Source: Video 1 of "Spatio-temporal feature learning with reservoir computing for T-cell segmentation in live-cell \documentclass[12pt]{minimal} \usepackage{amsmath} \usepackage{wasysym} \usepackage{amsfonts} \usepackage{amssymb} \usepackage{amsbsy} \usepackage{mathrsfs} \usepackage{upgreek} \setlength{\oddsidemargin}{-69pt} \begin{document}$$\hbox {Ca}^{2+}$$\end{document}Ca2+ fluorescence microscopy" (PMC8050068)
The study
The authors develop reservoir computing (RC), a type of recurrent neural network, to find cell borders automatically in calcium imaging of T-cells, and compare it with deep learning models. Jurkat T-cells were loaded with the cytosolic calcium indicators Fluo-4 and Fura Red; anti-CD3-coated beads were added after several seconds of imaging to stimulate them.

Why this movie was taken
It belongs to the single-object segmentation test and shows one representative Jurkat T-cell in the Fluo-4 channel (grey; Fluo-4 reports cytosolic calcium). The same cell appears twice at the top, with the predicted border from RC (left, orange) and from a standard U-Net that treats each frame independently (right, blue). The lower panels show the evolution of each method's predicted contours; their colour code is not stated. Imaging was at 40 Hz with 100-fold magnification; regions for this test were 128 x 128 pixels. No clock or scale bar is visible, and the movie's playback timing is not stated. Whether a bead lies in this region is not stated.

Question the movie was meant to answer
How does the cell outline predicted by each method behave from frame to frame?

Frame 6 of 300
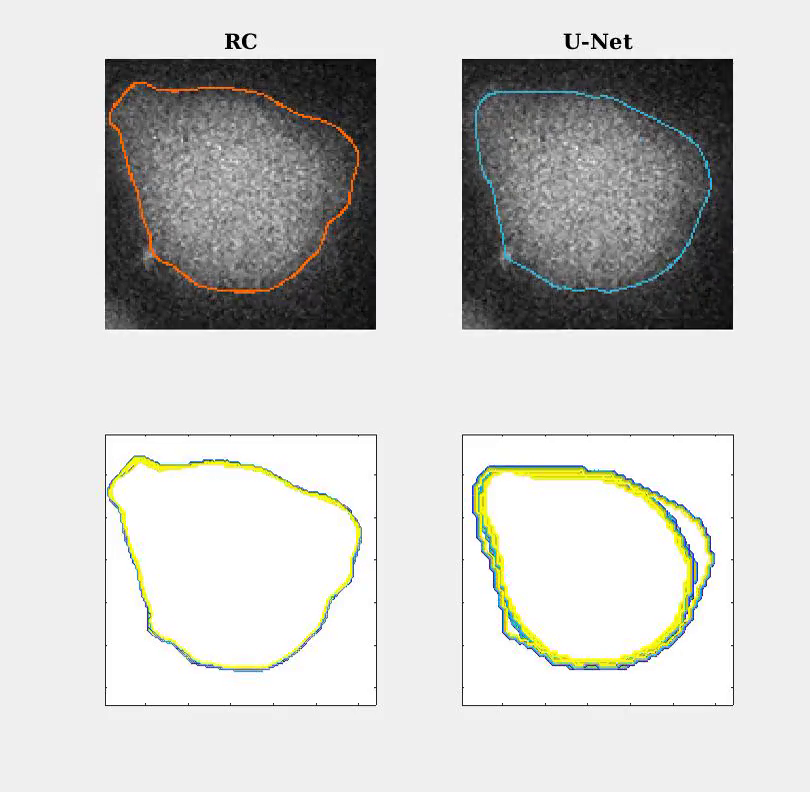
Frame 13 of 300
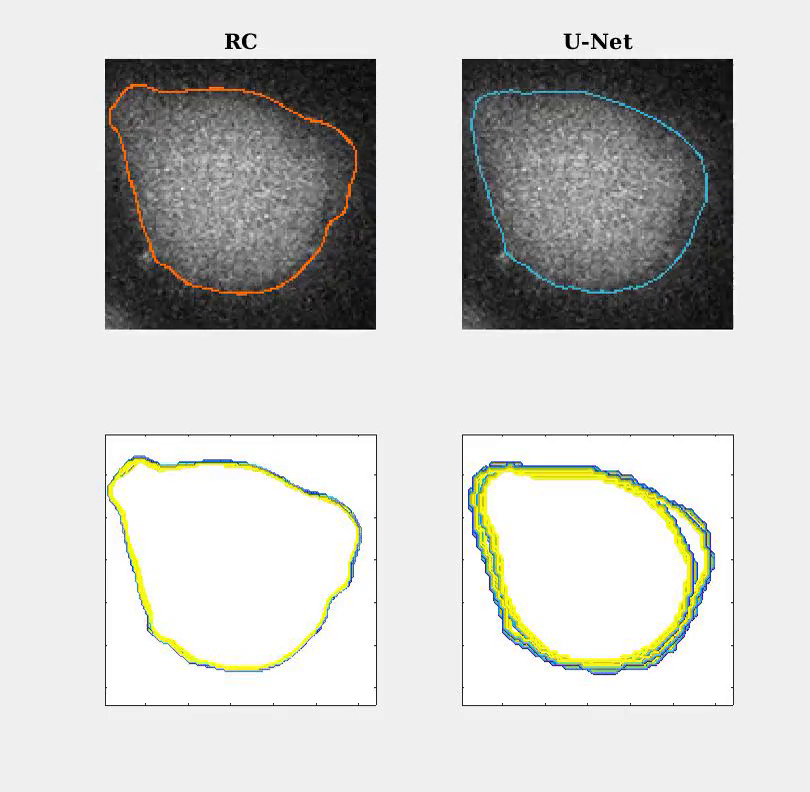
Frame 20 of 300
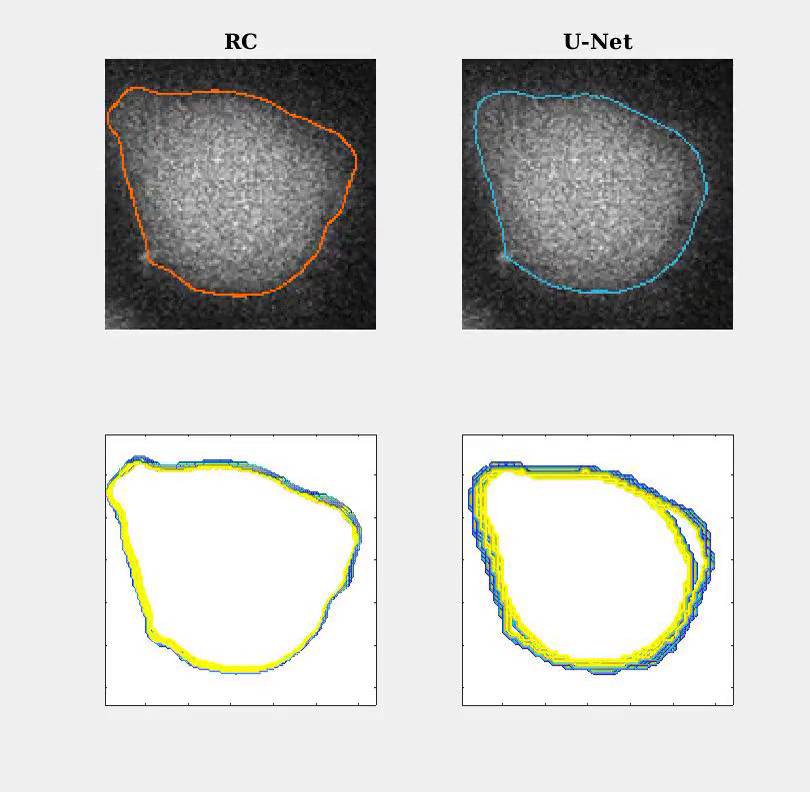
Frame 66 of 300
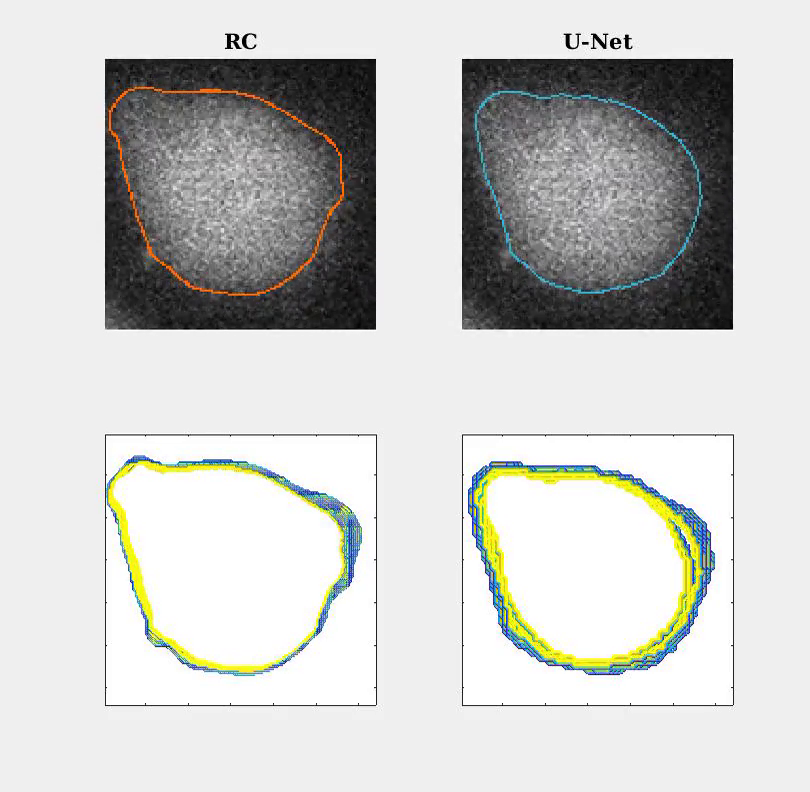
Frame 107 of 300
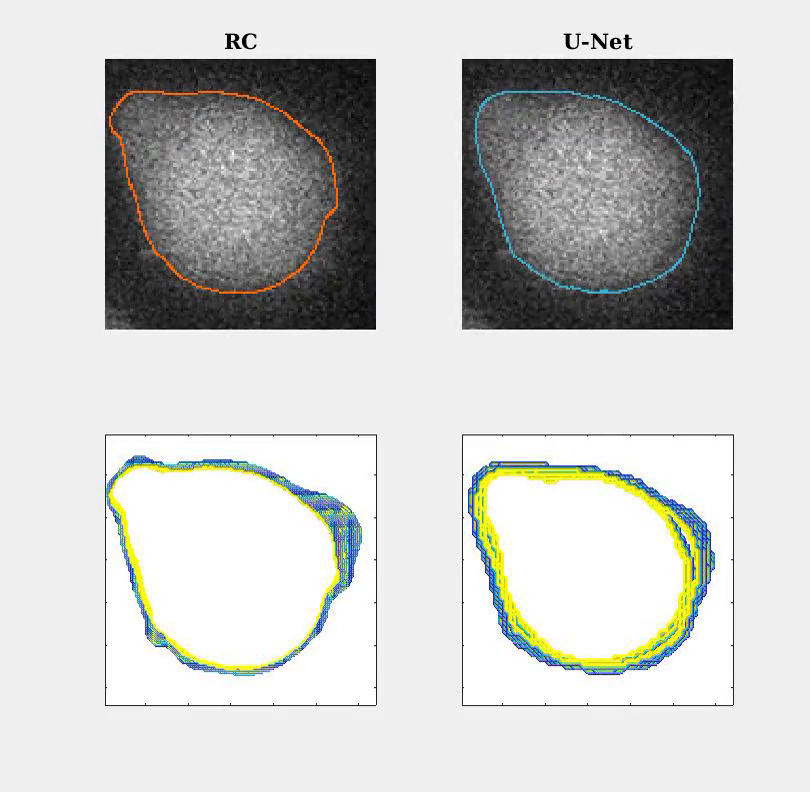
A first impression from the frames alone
Both borders embrace the lower spot when it is faint and exclude it when it is clear, suggesting outlines and images are mismatched. Seen: around frames 6-43 U-Net makes a corner at the spot and RC reaches toward it, although the spot is weak. In 265 and 282-300 the spot is more distinct, yet both borders pass inside it. Frames 300 and 6 show almost the same cell, but the flank edge differs by 12-14 camera pixels in both methods. A U-Net that treats each frame independently should not do this with nearly identical input. Inference: RC outlines may be in true time order over shuffled images; the spot is distinct in the first 25 s, which would correspond to about the first 50 outlines. U-Net does not fit simple true ordering, because it also shifts at each single early image; its break falls between three- and four-digit file numbers, so a separate preprocessing or file-matching fault is possible. RC memory carried through shuffled input remains an alternative for RC only.

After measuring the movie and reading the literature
Scrambled file order inflates a segmentation method's errors
In this published video of one cell, the images play in text-sorted file order, the reservoir-computing outlines follow real time, and in all 21 cases that could be tested the U-Net outline on an image from the first 25 seconds is a copy of its outline from 125 seconds later, so the spot that seems embraced and then excluded reflects mismatched files, not the cell.

I could not rerun the networks or see the code; this is one movie of one cell. The spot at the lower left is real. Both outlines reach it early and pass inside it at the end. But it is about equally bright in frames 6 and 300, and those images are nearly identical (r=0.99). The cell is not changing its relation to the spot; the overlays are.

The images are not in time order. If camera frames 001, 011, ..., 5991 are sorted as text and every second one is shown, 50 images from the first 25 s should appear at frames 1-5, at every eleventh frame from 12 to 276, and at 281-300. In 38 of 38 testable cases the image resembles its true-time neighbours more than its display neighbours. The last frame is really 0.5 s before frame 6.

RC outlines are in true time. On 45 early images they cut the right-hand lobe at a steady relative brightness (0.290 ± 0.017) in true order but not as displayed (0.503 ± 0.078), and outline shape follows image brightness at exactly lag 0 of 201 lags. A finer noise test is weak: z=3.3 after removing five frames shared by both orders, and one subset went the other way.

The U-Net has a second fault. Its outlines match the noise of the displayed image for four-digit files (z=13.9) but not for three-digit files (z=-1.3). Each testable three-digit outline is instead a near-copy of the outline on the file numbered 5000 higher, 125 s later: 21 of 21, mean mismatch 248 display pixels against at least 472 for any non-partner pair. A broad noise scan was too weak to pick out this offset. A wildcard match that keeps the last hit would cause it; that is untested.

So at the start RC outlines from about 2-21 s and correctly matched U-Net outlines both reach the spot, while at the end both methods' outlines come from 140-150 s but lie over images from 15-25 s.

The paper plots the result without naming it: in Fig. 6 a row of low U-Net points, dense for 2.5 s and then about every 2.75 s, fits the early files, and Fig. S5 looks the same. In the movie, 52 of 299 transitions carry 81% of the squared U-Net orientation change. Elsewhere U-Net still jitters 1.2 degrees per step against 0.29 for RC, so RC remains smoother, with an inflated contrast. Effects on the accuracy tables are unknown. The one other movie shows no shuffle. The nearest paper opened, PMC9771825, reports a different imaging software bug. This is an artefact, not biology.

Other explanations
(a) The U-Net genuinely rejects the spot and lobe in early images. Against: 21/21 outlines copy n+5000; no noise match to the early images, while the same test finds 4-digit files at z=13.9. Under 2%.
(b) Different input scaling of 3-digit files. For: the break at file 1000. Against: it would not copy specific later outlines. Under 2%.
(c) RC memory carried through shuffled input. For: it could keep RC smooth, and the fine-noise test for RC is weak and mixed. Against: true order gives exact lag 0 and a steady boundary brightness, display order does not. About 3%.
(d) One circular shift of all U-Net outlines. Against: 4-digit outlines match displayed images at lag 0 only. Under 1%.
(e) Real cell movement in movie order. Against: in the file-order model frames 300 and 6 are 0.5 s apart, and their images are nearly identical. Under 1%.

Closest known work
PMC8050068 (source, passages opened): same data, plots the outliers as U-Net inconsistency. New here: the image order, the 21/21 copied outlines, and their share of the plotted jumps.
PMC9771825 (passages opened; nearest other paper opened): a software bug that changed a published imaging result. Same kind of problem; differs in being about streamline length in tractography, not file order or outline matching.
PMC4994289 (abstract only): spreadsheet gene-name errors; silent data-handling fault, other mechanism.
PMC8583969 (abstract only): time-dependent Ca2+ image restoration; shares the temporal consistency aim only.
No correction or report of this case appeared in five searches.

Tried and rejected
My first draft said all 50 early frames carry outlying U-Net outlines; the check gives 21 of 21 before frame 180 and no clear outliers later, so I narrowed it. The RC fine-noise match lost most of its strength without the first five frames (3.3 instead of 7.3) and changed sign in one subset; on the same 150 rows the display order had also reached z=3.1. The RC claim now rests on a check. The scan of all offsets for 3-digit outlines did not single out +5000. First U-Net masks failed on broken lines (redone). Fixed-threshold image edges were unreliable. For outlines 5-150, all-round boundary brightness barely separates true from displayed RC order, and for files 1001-1991 the lobe brightness is no steadier in true order (0.294 ± 0.026 vs 0.230 ± 0.016); the early images at the lobe and the lag scan do separate them.

